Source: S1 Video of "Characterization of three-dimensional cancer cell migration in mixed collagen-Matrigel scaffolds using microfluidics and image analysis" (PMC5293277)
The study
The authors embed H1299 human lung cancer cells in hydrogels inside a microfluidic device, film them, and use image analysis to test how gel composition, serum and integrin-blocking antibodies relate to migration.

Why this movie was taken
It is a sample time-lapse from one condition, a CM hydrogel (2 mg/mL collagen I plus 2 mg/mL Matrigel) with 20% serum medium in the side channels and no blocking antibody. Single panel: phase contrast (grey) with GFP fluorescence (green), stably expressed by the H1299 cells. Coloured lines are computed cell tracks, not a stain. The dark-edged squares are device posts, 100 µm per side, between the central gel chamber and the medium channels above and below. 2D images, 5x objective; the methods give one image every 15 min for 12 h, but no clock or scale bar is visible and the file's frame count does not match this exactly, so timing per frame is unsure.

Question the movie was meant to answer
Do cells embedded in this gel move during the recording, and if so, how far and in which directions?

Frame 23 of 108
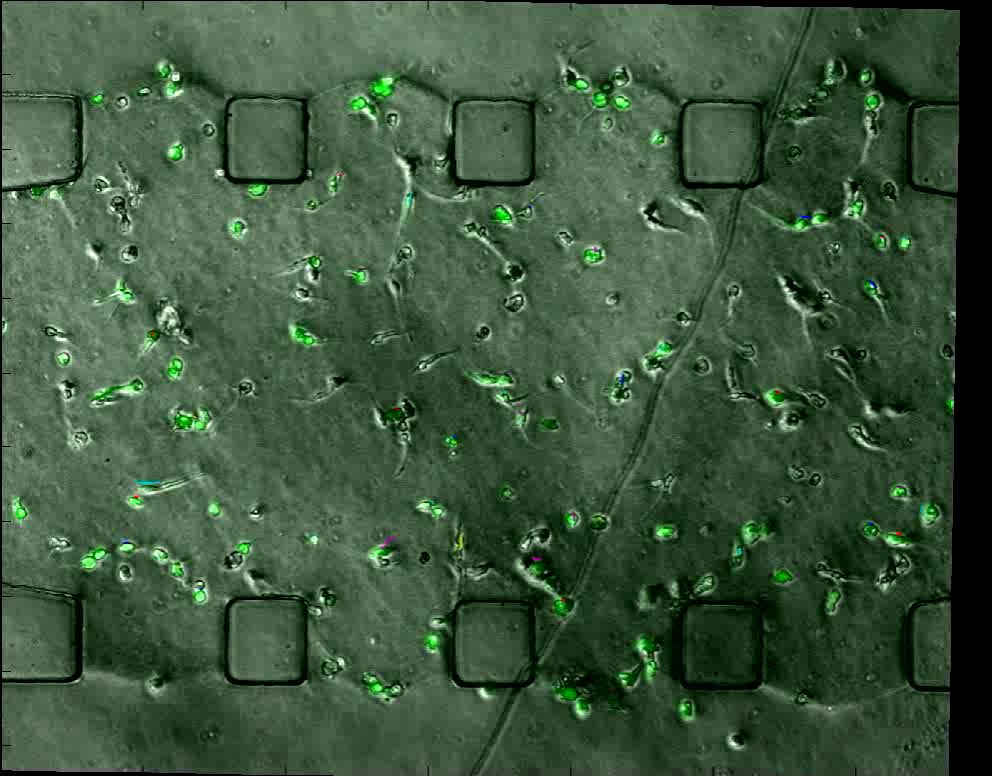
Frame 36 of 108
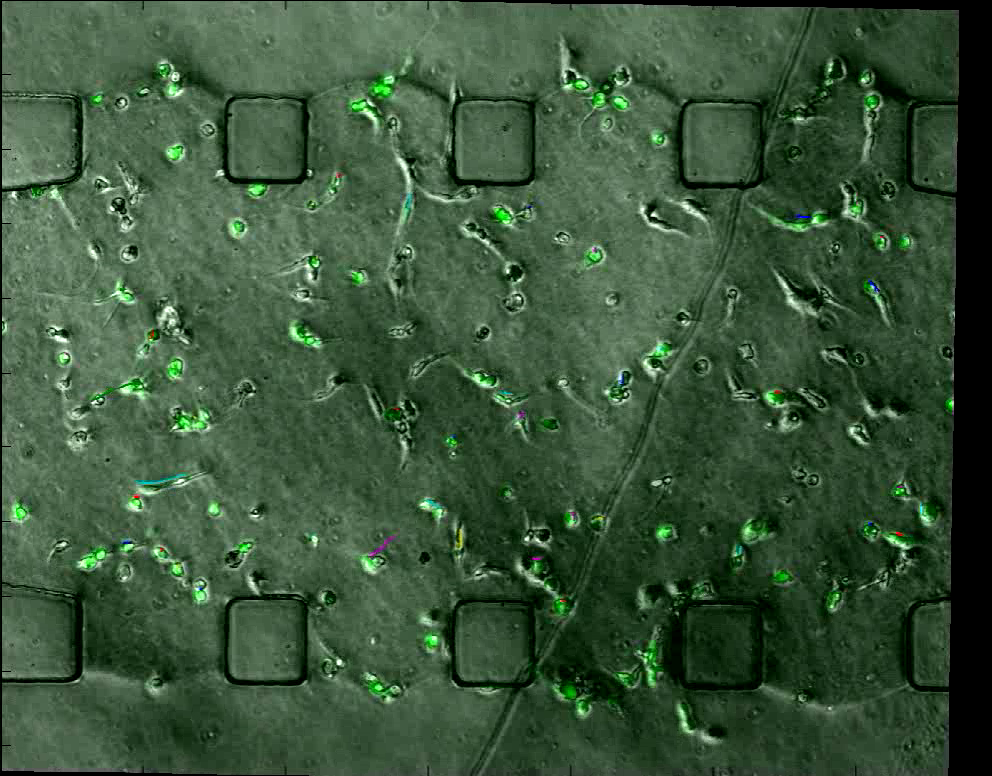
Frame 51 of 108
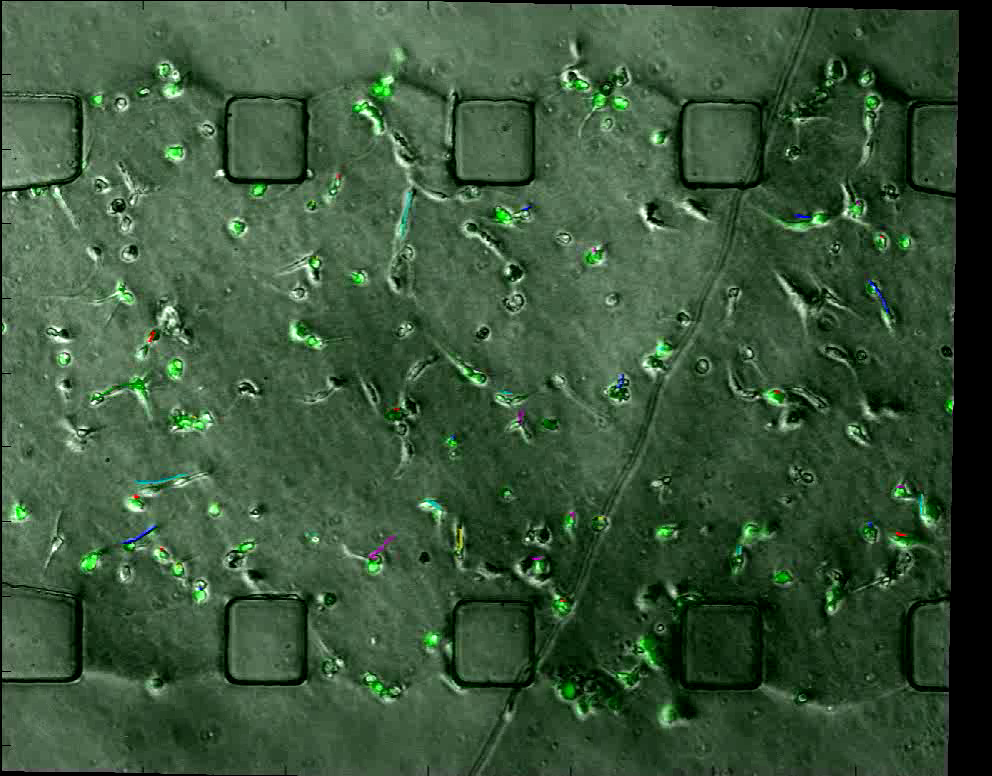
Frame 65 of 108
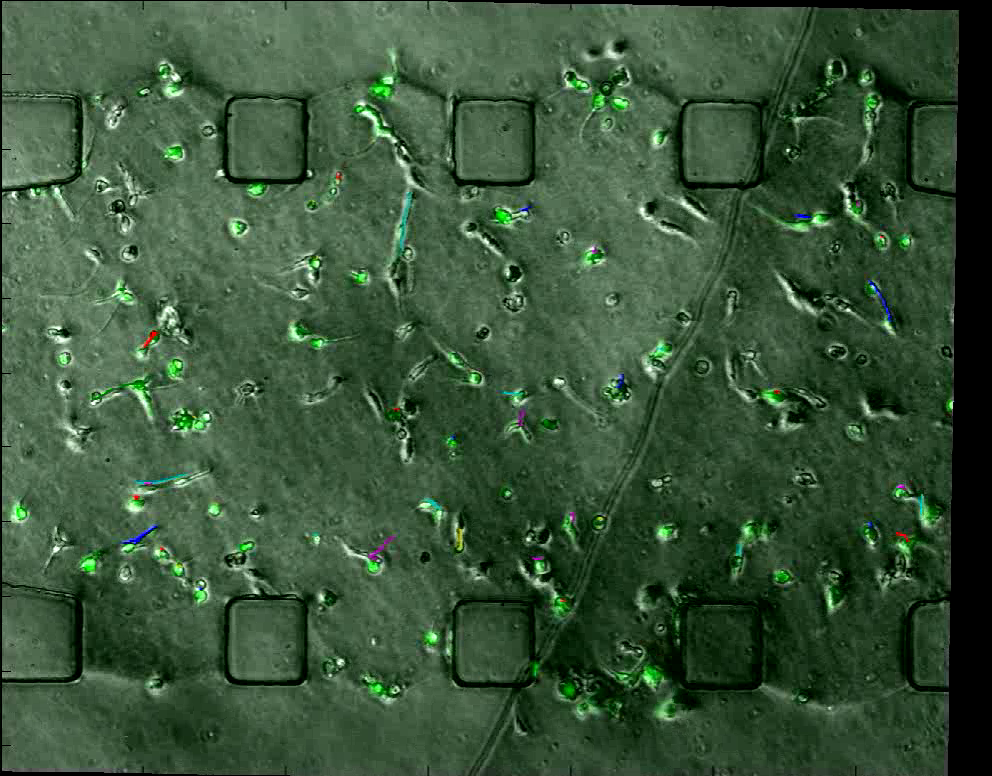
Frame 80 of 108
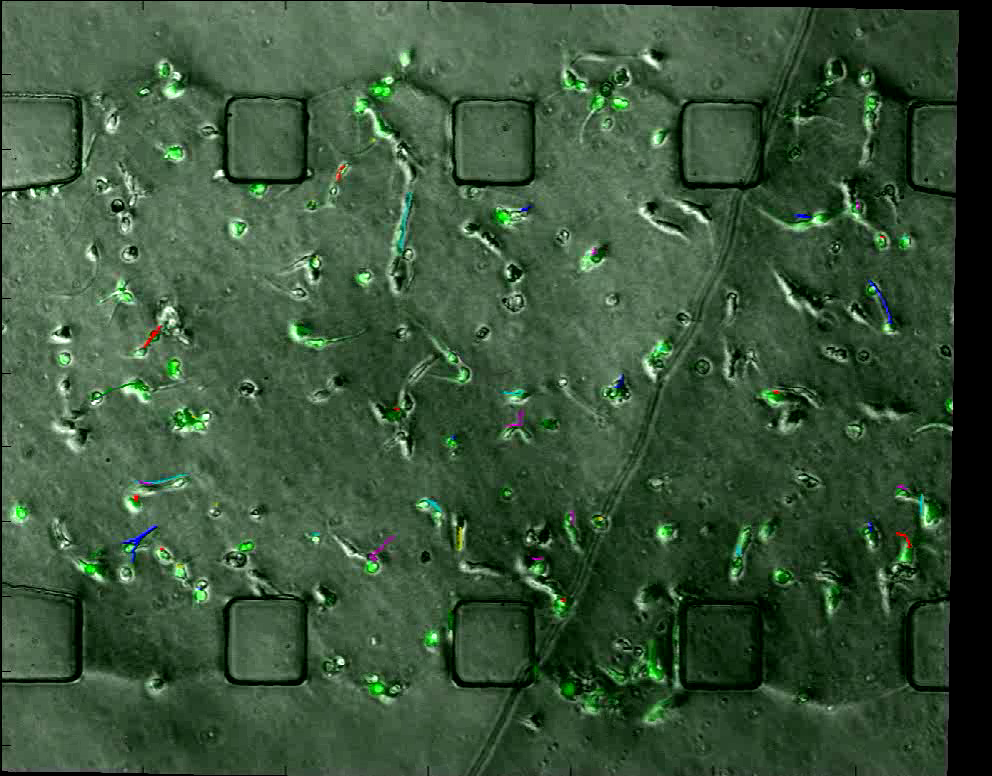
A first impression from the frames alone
A fine process of roughly 70 µm stays out for most of the movie without carrying its cell body. Seen: around frame 22-25 a thin process appears, running from a small round body toward a small distal spot. It is still there at frame 106 in nearly the same position, while the body barely moves and neighbouring cells repeatedly extend and retract. The notes recorded its appearance but not its persistence. Inference: most protrusions here turn over, so this one may be a different class, such as a stabilised (possibly microtubule-rich) extension, an intercellular bridge or a process lying along a fibre. It could also be a retraction fibre or inert debris.

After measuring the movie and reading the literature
Cell keeps a long arm without moving
One lung cancer cell in the gel holds out an arm of about 67 micrometres for nine hours or more while its body only rocks in place; it is the longest-lasting of seven arms checked, but most of the others also last for hours, so nothing shows it is a special kind.

Cells crawling through a gel usually push out an arm, then follow it or pull it back. The first reader noticed one small round H1299 cell that seemed to do neither. For that one cell the observation holds. An arm of about 67 um joins the bright body to the edge of a small ringed spot and is there in the frames viewed through to 106. The file holds 48 distinct images, as expected for 12 h at 15-minute spacing, so the clear part lasts about 9 h. The line shifts sideways by only about 0.5 um (SD) while the body rocks up to about 10 um along it, ending 4-7 um nearer the spot depending on the measure.

Two details need correcting. The arm did not start at frame 22: a fainter line precedes it, and a compression refresh made it look sudden. And the spot is probably not a second cell, since it sits still from the start.

Is it a different class? I followed seven hand-picked processes. A permissive test made three others look equally long-lived, but a stricter identity test did not: the candidate ran 11.5 h, D 9.25 h, the others 2.5-6.25 h, apart from F, whose 12 h is false because its pictures show it retracting. D's body moved forward 10.7 um. So 0 of 6 comparators matches both the lifetime and the stationary body; the closest is A. Against a separate class, 5 of 6 last 5 h or more, so the candidate may simply be the tail of a spread. Seven picked cases cannot decide.

The decisive tests, membrane and tubulin staining and collagen imaging, cannot be run. The likeliest reading is an ordinary cylindrical protrusion of a cell that stays put. The paper describes such protrusions in this gel with serum and shows one in Fig 8i; its anti-beta3 movie has almost none. The main rival is a track in the gel: the cell has essentially no GFP, so the line cannot be shown to hold cytoplasm. A single collagen fibre is unlikely, as fibres here average 2.73 um.

The paper gives no protrusion lifetimes in what I read, and its fluorescence-based tracking would probably omit this cell. Protrusions of 30-100 um in collagen are already described. What is left is one modest, unexplained example.

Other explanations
1. Matrix track (gel tunnel or traction-aligned collagen) rather than membrane: about 0.17. For: no GFP; contrast comes up along most of the length; line immobile while the body moves; path A keeps a faint double line after its cell changes shape. Against: mean fibre length in this gel is 2.73 um and Fig 5b shows only short fibres and small bundles, so a single fibre of 67 um is unlikely; it joins the body.
2. Pre-existing process coming into focus: about 0.08. For: faint before frame 22. Against: nearby small spots look unchanged.
3. Truly distinct stabilised class: about 0.05. For: longest of 7, and 0 of 6 comparators match on both lifetime and still body. Against: 5 of 6 comparators last 5 h or more by checks, a continuous spread. Microtubules untested.
4. Bridge to a second cell: under 0.03. The spot is there from frame 1 and moves 0.2 px or less.
5. Retraction fibre: under 0.02. The body went slightly toward the spot.
6. Video artefact: excluded for the line, which outlasts several codec refreshes; it explains the sudden onset.

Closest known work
Nearest opened: PMC10605924 (passages). Cancer-cell protrusions 30-100 um long in collagen, extending and retracting at about 21-25 um/h, kept while the body crosses the basement membrane. Same length range; differs in coming from spheroids of other cells, and it says those cells lack them as single cells. Left as new: one single H1299 cell keeping such an arm for about 9 h with its body in place.
PMC5293277 (source, opened): same cells, gel and cylindrical protrusions; no lifetime.
PMC3534040 (opened, passages): A549, Panc-1 and MKN-1 after TGF-beta extend protrusions in collagen; colchicine, not cytochalasin B, retracts them within 3 h. A lead for microtubules only.
PMC4589685 (opened, passages): at 1 mg/ml collagen cells keep protrusion orientation over 12 h, but they move.
PMC6964905 (opened, passages): H1299 in the same gels, filopodia filmed for 1 h; no hours-long lifetimes in passages found.
PMC5893312 (abstract only): branched microtubule-core protrusions.

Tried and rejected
My own earlier claim that at least three other processes last as long: withdrawn. It rested on the permissive contrast test (A, D, F 12 h; C 11.25; B 7.75; H 7.5), which counts any structure on a fixed path. The identity test cut A to 6.25, C to 5.0, B to 6.0, H to 2.5 and D to 9.25 h, and its 12 h for F is contradicted by its own pictures, so that test also has false positives.
Sharp onset at frames 22-25: rejected. Tip growth rate: not reported, no clean front. Field-wide ridge persistence: swamped by post edges and cell outlines. Single-threshold ridge test: candidate 2.75 h, against C 4.5, D 4.5 and F 7.75; it misses visible lines such as A and the crease, so its negatives do not count. Sideways coupling of body and ridge: weak, inconsistent (rho 0.23-0.40). Comparator paths were hand-picked, not a census.

